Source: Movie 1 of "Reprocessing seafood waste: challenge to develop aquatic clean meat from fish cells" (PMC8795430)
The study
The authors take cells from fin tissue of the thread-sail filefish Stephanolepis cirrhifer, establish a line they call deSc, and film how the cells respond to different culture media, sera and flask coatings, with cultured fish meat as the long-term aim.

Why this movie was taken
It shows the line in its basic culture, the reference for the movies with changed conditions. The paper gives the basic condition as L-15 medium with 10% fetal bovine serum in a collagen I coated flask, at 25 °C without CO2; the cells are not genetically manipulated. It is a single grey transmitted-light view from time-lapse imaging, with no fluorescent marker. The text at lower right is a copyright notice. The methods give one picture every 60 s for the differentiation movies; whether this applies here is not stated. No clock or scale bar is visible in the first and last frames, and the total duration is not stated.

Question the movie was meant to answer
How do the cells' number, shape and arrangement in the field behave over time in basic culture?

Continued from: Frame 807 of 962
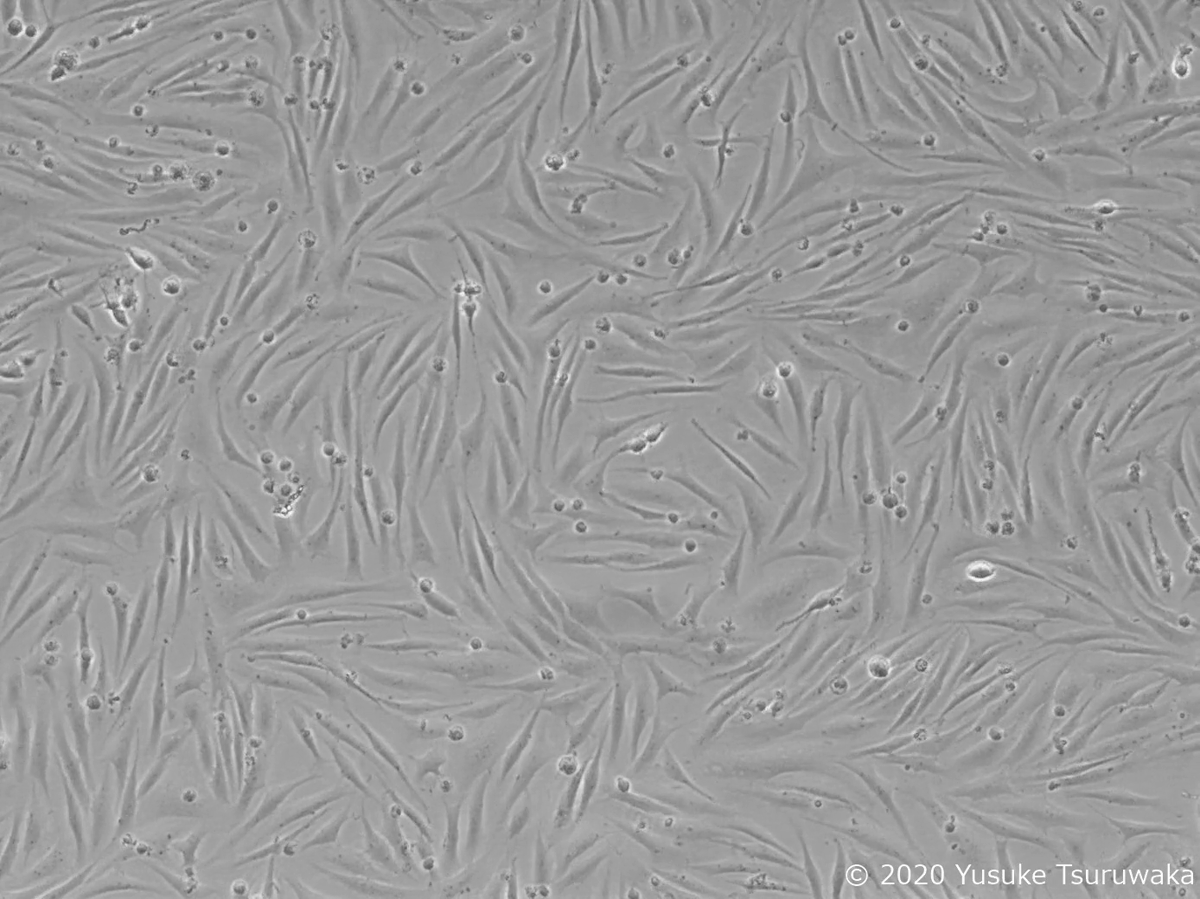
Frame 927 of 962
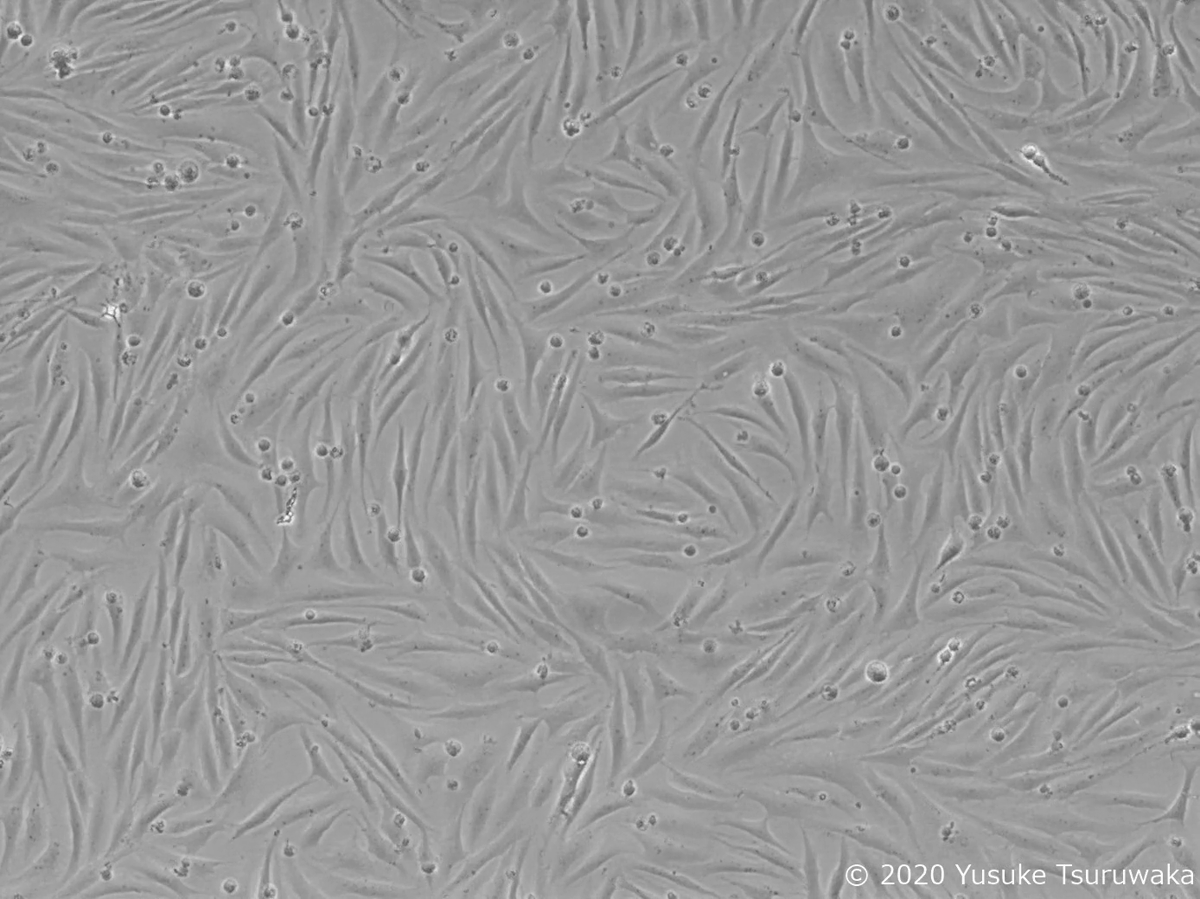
The deSc cells keep dividing at the highest rate so far while holding their streams and arcs. About thirty spindles round, pinch and respread as pairs in this interval. The bright oval cell from the last frame pinches into two bodies in line, which elongate and blend back into the layer, and the small bright pair in the central swirl separates into two flattened cells. Most pairs lie along the parent's former long axis, so division adds cells without breaking the local order. In other animal cells the spindle is likewise turned toward the interphase axis despite rounding (PMC7521479).

Death is rarer. In the crowded patch, the shortened spindle survives well into the interval, then abruptly blebs and collapses into a bright, star-shaped body held by thin processes, as expected if contraction outruns loss of adhesion. The cross elsewhere comes apart as one cell slides away and leaves a slender spindle. Beside a round cell near the bottom edge, two elongated cells stay side by side, one of them lumpy, without rounding or fragmenting.

Unspread bodies remain, and bare collagen has shrunk to small pockets. Basic culture thus sustains a motile, ordered and proliferating layer.

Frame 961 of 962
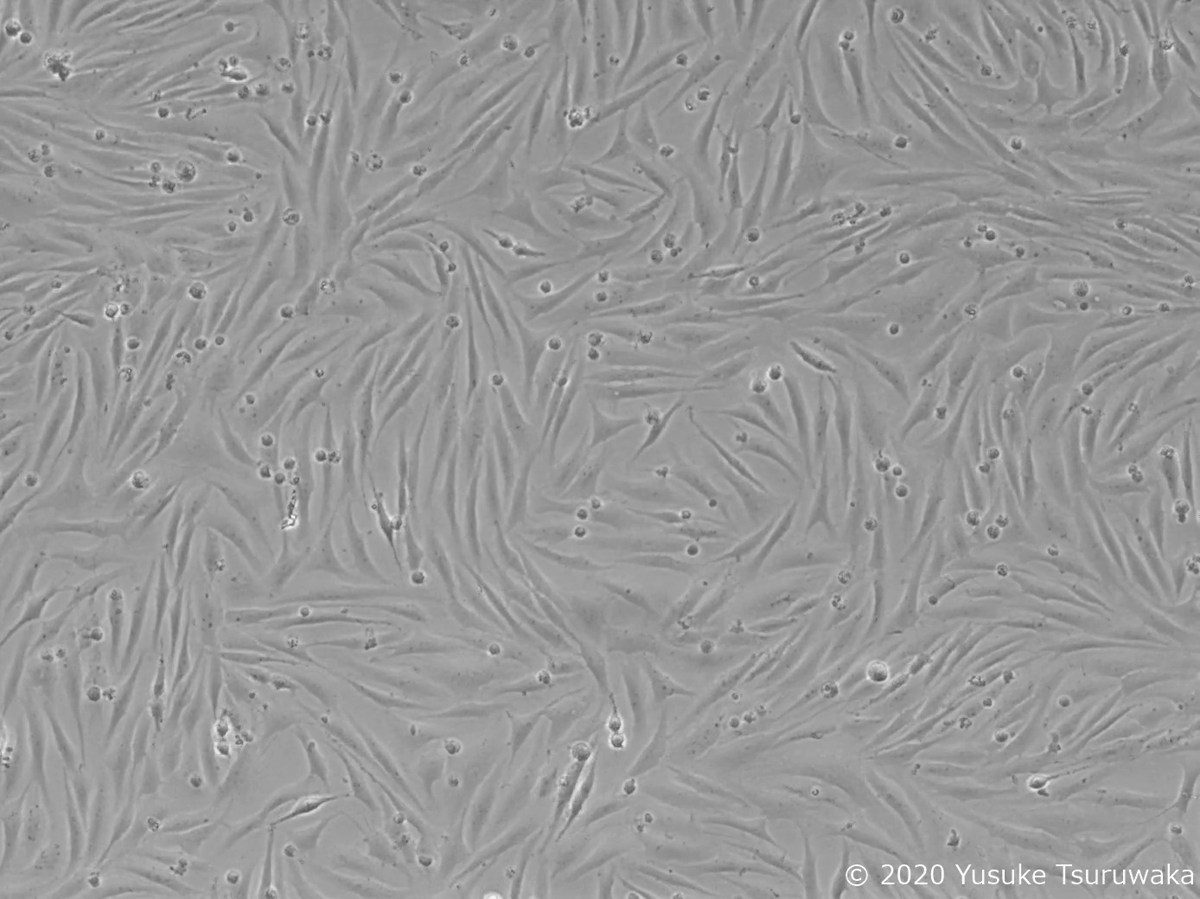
The deSc cells are still dividing within the aligned layer, and at least six more separate in this short interval, so the wave has not ended. In the left-central stream, one spindle becomes refractile and shortens into a thick body still tethered by a thin tail, then resolves into two bodies in line that flatten into the stream. Lower down, another thickened spindle splits into a pair that also loses its brightness. Two more cells round up later and end as bright doublets, probably in or just past cytokinesis. Underneath, adhesions probably loosen while the mitotic spindle lines up with the cell's long axis and an actomyosin ring cleaves it across, placing daughters along the stream and preserving local order.

Near the bottom edge, one of the paired elongated cells beside the round cell also rounds, divides and becomes spindle-like again, so it was healthy; its lumpy neighbour stays spread. The star-shaped cell in the crowded patch tightens into a compact sphere, completing what looks like a death, and a column of granular fragments persists. Divisions clearly outnumber visible deaths here, so basic culture supports proliferation, but the net change in cell number remains unmeasured.

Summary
The deSc cells are fin-derived adherent cells that turn attachment to collagen into a motile, locally aligned layer, then resume dividing. No clock is shown, so times are frame numbers; at the unconfirmed rate of 60 s per frame, the movie would last about 16 h.

At frame 1, spheres, partly flattened cells and spread polygons coexist, as expected soon after plating. By frame 87 most are spreading and the bright spheres have more than halved; by 207 most cells have polarised into spindles, probably through integrin adhesion, actin protrusion at the tips and actomyosin tension along the flanks. From 327 to 687 the cells mainly migrate and pack: neighbours align into bundles and arcs, and bare gaps shrink. By 807-961 these have become adjoining streams with different axes, and the layer is nearly continuous.

Turnover accompanies this. From about frame 105, some spread cells bleb, contract or fragment, which suggests death. Division is first traceable near frame 280, stays rare until about 600, then becomes frequent: over seventy cells can be followed into pairs, most of them after 687. Some small round bodies never spread.

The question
The movie answers most of this. Shape is clear: mixed round and polygonal cells (frame 1) become mostly spindles (207) and remain so to 961, except for brief rounding at division. Arrangement is also clear: scattered cells without shared orientation (1) form small parallel groups (207), then bundles and arcs (567), and finally interlocking streams (807, 961), without one field-wide axis. Local alignment rises until about 760, then levels off.

Number rises late. Early coverage came from spreading and elongation, not growth. Per 120 frames, the pairs I could follow were four (207-327), two (327-447), one (447-567), at least eight (567-687), more than twenty (687-807) and about thirty (807-927), with at least six more in the last 34 frames. Visible deaths after 687 are far fewer, so net growth is likely then. With several hundred cells in the field, this is a modest gain rather than a doubling. Cells crossing the field edges and overlapping spindles prevent an exact count. The pattern fits a lag after passage followed by re-entry into the cycle; a rise driven by contact or conditioned medium is not excluded.

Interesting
First, dividing cells place their daughters along the stream. In 70 divisions with a measurable axis, the pair lay a median 13° from the parent's earlier long axis, and about 80% lay within 30°, where a third would by chance. In other animal cells the spindle is turned toward the interphase axis despite rounding (PMC7521479). Alignment of division is well supported; that it maintains the streams is a guess, which blocking mitosis, or randomising its axis by perturbing the spindle-orienting protein LGN, would test.

Second, the streams meet at swirls and junctions where axes conflict (807, 961), resembling defects in a nematic material, as described for myoblast sheets (PMC10019763). Alignment is certain; the physical analogy is moderately supported. Orientation maps and defect tracking at several plating densities would test it, and grooved collagen could show whether the pattern can be steered, which might matter for muscle-like texture.

Third, many small round bodies persist beside or on spindles to frame 961, some moving with them and others staying put. Their count changes little after frame 87, but their identity is unknown: weakly adherent living cells, a distinct fin cell type, or remnants of dying cells. Viability and caspase dyes, lineage markers and replating collected bodies would distinguish these.

